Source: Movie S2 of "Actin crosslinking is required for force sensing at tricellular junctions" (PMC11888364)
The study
The authors ask how the actin cytoskeleton and cell junctions respond to mechanical force in the epithelium of the living Drosophila embryo during axis elongation (stage 7–8). They focus on tricellular junctions, where three cells meet, and on the actin crosslinker Fimbrin.

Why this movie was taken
A laser is used to ablate the apical cortex of one cell, a way to alter the force locally at its tricellular junctions. The embryo expresses Canoe-YFP, a fluorescent version of a protein linking adherens junctions to actin. Single panel, single channel, mpl-inferno colours (dark purple low, yellow high). The field is 20 x 20 µm. The printed clock runs from 0 to 170 s over 18 frames (about 10 s apart); t=0 is the time of maximal area expansion of the ablated cell, after the cut. The ablated cell is not marked. Genotype is probably wild type, judged from file order; a matching movie (S3) shows a Fimbrin mutant.

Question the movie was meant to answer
What happens to cell shape and to Canoe-YFP at cell junctions after apical ablation?

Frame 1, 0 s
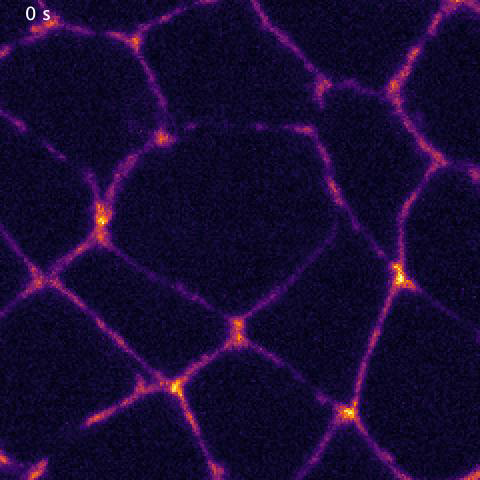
The germband epithelium is a sheet of cells joined near their apical surfaces by adherens junctions, where E-cadherin complexes hold neighbours together and Canoe helps couple them to actin. Beneath each apical surface, a contractile actomyosin network pulls inward on these junctions. Because neighbouring cells pull against one another, the corners where three cells meet must bear forces from several directions; Canoe is known to accumulate there under tension and reinforce adhesion. Crosslinkers such as Fimbrin probably help the actin network transmit that load. Cutting one cell's apical cortex removes much of its inward pull, so the experiment asks how its shape and its corners' Canoe respond as forces change.

The large central cell is probably the ablated one. At maximal expansion, its neighbours' pull has presumably outweighed its weakened cortex, consistent with its broad apex and outward-bowed upper-left side. Canoe remains concentrated at most vertices, including the cell's left and lower corners, but is thin along its lower edges, patchy along its upper edge and barely detectable near its right corner. Stretching may have diluted Canoe there, though laser bleaching or junctions leaving focus could also contribute; without a pre-cut frame, the change cannot be measured.

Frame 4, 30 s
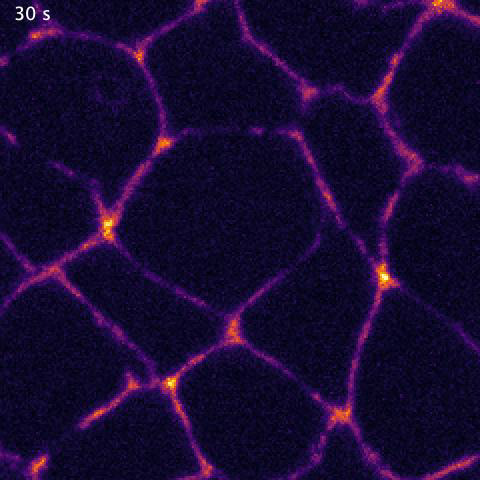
The ablated cell has begun to recoil from its maximal expansion. Its apex shrinks by about a seventh, mostly because its left and right sides draw together, while its lower corner hardly moves. The neighbours on the right follow by about half a micron with their junctions still connected, so adhesion appears to hold as the load shifts. Returning cortical contraction may start this narrowing, but in a companion myosin movie from the same study no myosin has visibly built up inside the ablated cell by this stage, so elastic recovery or neighbours pushing back could contribute. The upper-left side, bowed outward at 0 s, is now nearly straight, suggesting a better balance between this cell's cortex and its neighbour's.

The short contact with the left neighbour closes up, so the elongated bar of Canoe at the left corner shortens from about 1.6 to 1.2 µm. Canoe at the upper-left corner brightens by about a quarter, as expected if junctional material is gathered there as the cell narrows, or if tension recruits more. The right corner remains faint and the upper edge patchy, so the gain in Canoe is uneven.

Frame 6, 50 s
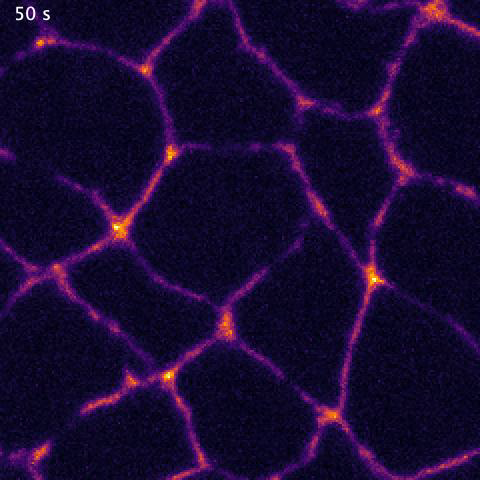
The ablated cell now contracts faster: its apex loses about a quarter of its area in 20 s, compared with about a seventh over the previous 30 s. All sides now move inward, including the lower corner that had hardly moved. Neighbours above, below and to the right shift toward the cell from different directions, which argues against drift as the main cause and fits an inward pull by a rebuilding actomyosin cortex, although myosin is not labelled. The junctions remain connected, so adhesion appears to carry this load. The lower-left edge bows outward more, perhaps because its ends approach faster than the junction can shorten.

The ablated cell's corners now carry on average about a fifth more Canoe than at 0 s, whereas corners away from it have not brightened. Canoe along the upper-left edge becomes about 30% denser while that edge shortens by only a tenth, so crowding alone does not easily explain it; restored tension may recruit more, though tilt or focus could add. The upper edge also gains a little Canoe as it shortens but remains the faintest side.

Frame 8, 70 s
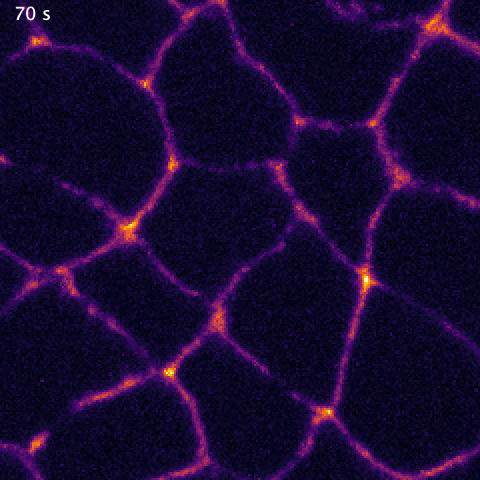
The ablated cell keeps contracting at nearly the same absolute pace, so its apex is now just under half its size at maximal expansion. The upper edge, nearly straight before, now sags about 0.2 µm into the cell, and the lower-right edge bends inward by a similar amount, while the upper-left edge stays almost straight. That fits a medial actomyosin network pulling directly on some edges, probably rebuilt across the damaged apex, but compressed, slack edges or pressure from the neighbours could also bend them. The lower-left edge bows outward less, so any mismatch there is easing. The upper neighbours are drawn in by roughly 0.4–0.8 µm while the lower corner barely rises, so the response is uneven, and some regional tissue movement may contribute.

Canoe becomes denser at the upper-right corner, and a faint but more continuous signal joins the lower-right edge to the patch at the right corner. Along the lower-left edge Canoe density rises about as much as the edge shortens, as simple crowding would predict. The upper edge shortens by about a tenth without gaining Canoe in this interval, although so weak a signal fluctuates.

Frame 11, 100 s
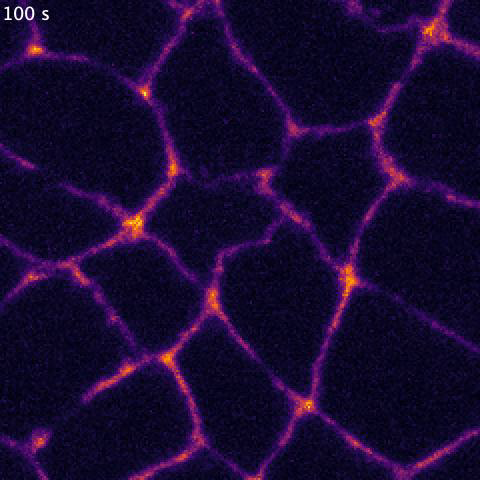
The ablated cell keeps contracting but at a little over half its previous absolute rate, losing about another third of its apex in 30 s, so about 30% of its maximal area remains. The lower corner, which had moved little, now rises by about 0.8 µm while the upper-right corner is drawn in by a similar distance. A rebuilt medial actomyosin network probably pulls on most sides, although regional tissue movement may contribute, since junctions farther to the right also shift toward the cell.

The lower-right and upper edges now dip more deeply into the cell, by about 0.7 and 0.4 µm, because their ends approach faster than the junctions shorten. Such folding suggests low tension along these edges; local actomyosin attachments could pull the kinks inward, or slack membrane could buckle. The corners stay connected, so adhesion still appears to hold.

The corners still hold about a fifth more Canoe than at 0 s, while corners away from the cell are no brighter, and the upper-right corner continues to gain. Canoe is also about 75% denser along the upper-left and both lower edges than at 0 s. On the lower-left edge, shortening alone accounts for this; the upper edge remains faint and broken.

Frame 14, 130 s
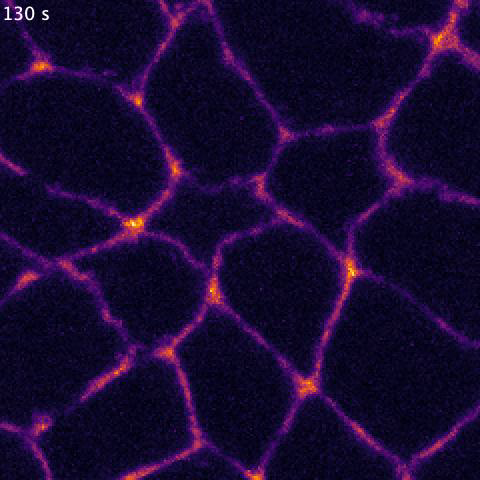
The ablated cell keeps contracting but more slowly, losing about a quarter of its apex in 30 s, compared with about a third over the previous 30 s. Probably the rebuilt cortex now meets more resistance as junctions crowd together and the apex narrows to a little over a fifth of its maximal area. Its left and upper-left corners stay nearly fixed while its lower and upper-right corners draw in by roughly 0.4 µm, so constriction remains lopsided.

The sharp kink in the lower-right edge smooths into an arc, and the lower-left edge, which once bowed outward, now bulges into the ablated cell. The lower neighbours thus appear to round into the vacated space, perhaps because their pressure exceeds the resistance of slack junctions, with inward cortical pull also possible.

Canoe remains strong at the left and lower corners, so the corners appear to keep adhesion connected. Along the edges its distribution evens out somewhat: the upper-left edge fades by nearly a fifth from its 100 s level, while the upper edge becomes denser, though still the faintest.

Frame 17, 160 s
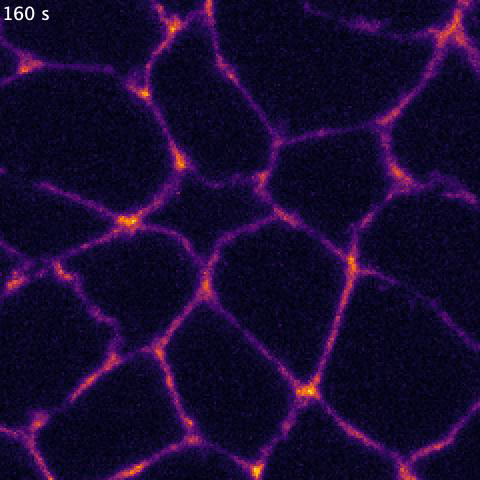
The ablated cell has nearly stopped contracting: its apex stays at a little over a fifth of its maximal area. Its inward cortical pull is probably now balanced by crowded junctions and resistance from its neighbours. It still changes shape, because its lower corner slides about 0.3 µm leftward and its upper-left edge lengthens, while the lower neighbours keep bulging into it and leave a tapered tip between them. A rebuilt actomyosin network could still be active, but it no longer produces net shrinkage.

Nearby junctions keep remodelling. The contact running up from the ablated cell's upper-right corner shortens by about a quarter, while a short, faint contact below the lower-left neighbour lengthens from about 1.4 to 1.9 µm. Ordinary axis-elongation forces could drive both, as could the local contraction.

Canoe thins by about a fifth along the lengthening upper-left edge and dims by roughly 10–15% at the left and lower corners, which remain enriched. Load may be easing, but corners away from the cell dim slightly too, so bleaching or focus could contribute.

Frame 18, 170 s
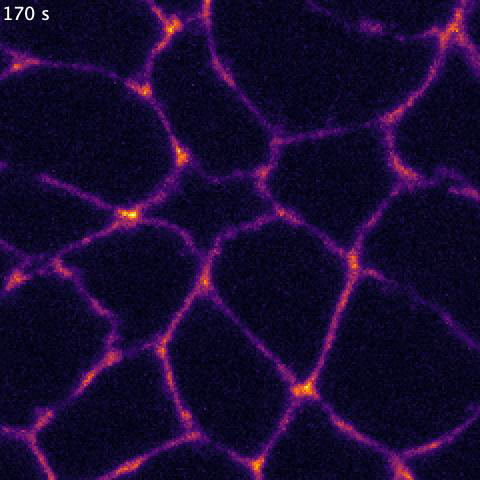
The ablated cell has reached a plateau: its apex holds at a little over a fifth of its maximal area, now for a second interval. Most of its corners shift about 0.2 µm the same way as much of the neighbouring tissue, so this is mainly tissue drift. Inward cortical pull is probably still balanced by crowded junctions and resistance from the neighbours bulging in from below.

Canoe at the left corner is gathered into a more compact spot, so it looks brighter there, but the total around this corner hardly changes; the lower corner stays as dim as at 160 s. Neither corner therefore shows a clear further gain or loss, and whether load has eased remains open. The upper edge remains the faintest side, so Canoe is still not even around the constricted cell.

The short contact below the lower-left neighbour stays open at about 2 µm, with little clear growth in this last 10 s. Corners stay connected throughout the frames shown, suggesting that adhesion survived both expansion and constriction.

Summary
Epithelial cells pull on shared adherens junctions through apical actomyosin, and Canoe helps couple junctions to actin, especially at tricellular corners. The cut probably weakened the central cell's pull, so its neighbours stretched it to its widest at 0 s. By 30 s it had recoiled by about a seventh. It constricted fastest from about 30 to 70 s, to just under half its maximal area, then slowed through 30% at 100 s and settled at a little over a fifth from 130–140 s. Shrinkage far below the stretched size suggests active contraction rather than elastic recoil alone. Myosin was not labelled here, but in a companion myosin movie it accumulates inside the ablated cell from about 50–60 s, and wounded germband cells are known to constrict through medial-apical actomyosin (PMC4775222).

Surrounding junctions moved inward, so the epithelium apparently kept transmitting force. Several edges folded and the lower neighbours rounded into the vacated space by 130 s, suggesting that junctions slackened as corners converged. Canoe at the ablated cell's corners rose by about a fifth on average by 50–100 s, while corners elsewhere did not brighten. The contact with the left neighbour closed to a compact corner, and the early gap near the right corner became continuous by 100–130 s.

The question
After maximal expansion, the ablated cell constricts to a little over a fifth of its area (0, 50, 100, 130 and 170 s). Canoe increases modestly at its corners during the contraction, most at the upper-right and upper-left, and then partly declines. The upper-left edge gains Canoe until about 100 s and returns to its starting density by 170 s; the upper edge gains some but stays the faintest. No lasting break appears.

The movie answers the shape question clearly from 0 s onward, but the Canoe question only partly. Without pre-cut frames, it cannot show how much Canoe the expansion gained or lost, and corner gains could reflect crowding as well as recruitment. The early gap could be local separation, dilution, bleaching or lost focus. One wild-type-like example, without a membrane marker or the mutant, cannot establish Fimbrin's role.

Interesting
1. Edges differ in how Canoe follows shortening. On the lower-left and upper edges, density rises as length falls and the total at the end is close to that at the start, as crowding predicts. The upper-left edge gains about half again its starting total by 50 s and later loses it, while the upper-right edge loses Canoe as it shortens. Edges may differ in tension or Canoe turnover. Confidence is moderate, since focus and junction tilt may contribute. Image E-cadherin and myosin alongside Canoe in z-stacks, and measure Canoe recovery after photobleaching on each edge.

2. Constriction is lopsided: between 100 and 130 s the left corners hold nearly still while the lower and upper-right corners draw in. Neighbours may resist unequally, or the cortex may rebuild unevenly. The asymmetry is clear after allowing for small drift; its cause is uncertain. Label myosin, and cut individual edges to compare recoil.

3. Left of the ablated cell, a near four-cell meeting point at 0 s opens into a contact about 1 µm long by 100 s, and the short contact below the lower-left neighbour grows from about 1 µm at 110 s to about 2 µm at 170 s. That is about 1 µm per minute, between the 0.8 reported for unloaded new contacts and the 1.7 reported when wounded neighbours pull on them (PMC4775222). Constriction may help, or this may be ordinary axis elongation. The growth is fairly certain, its cause weakly supported. Compare contact growth near ablated and uncut cells.

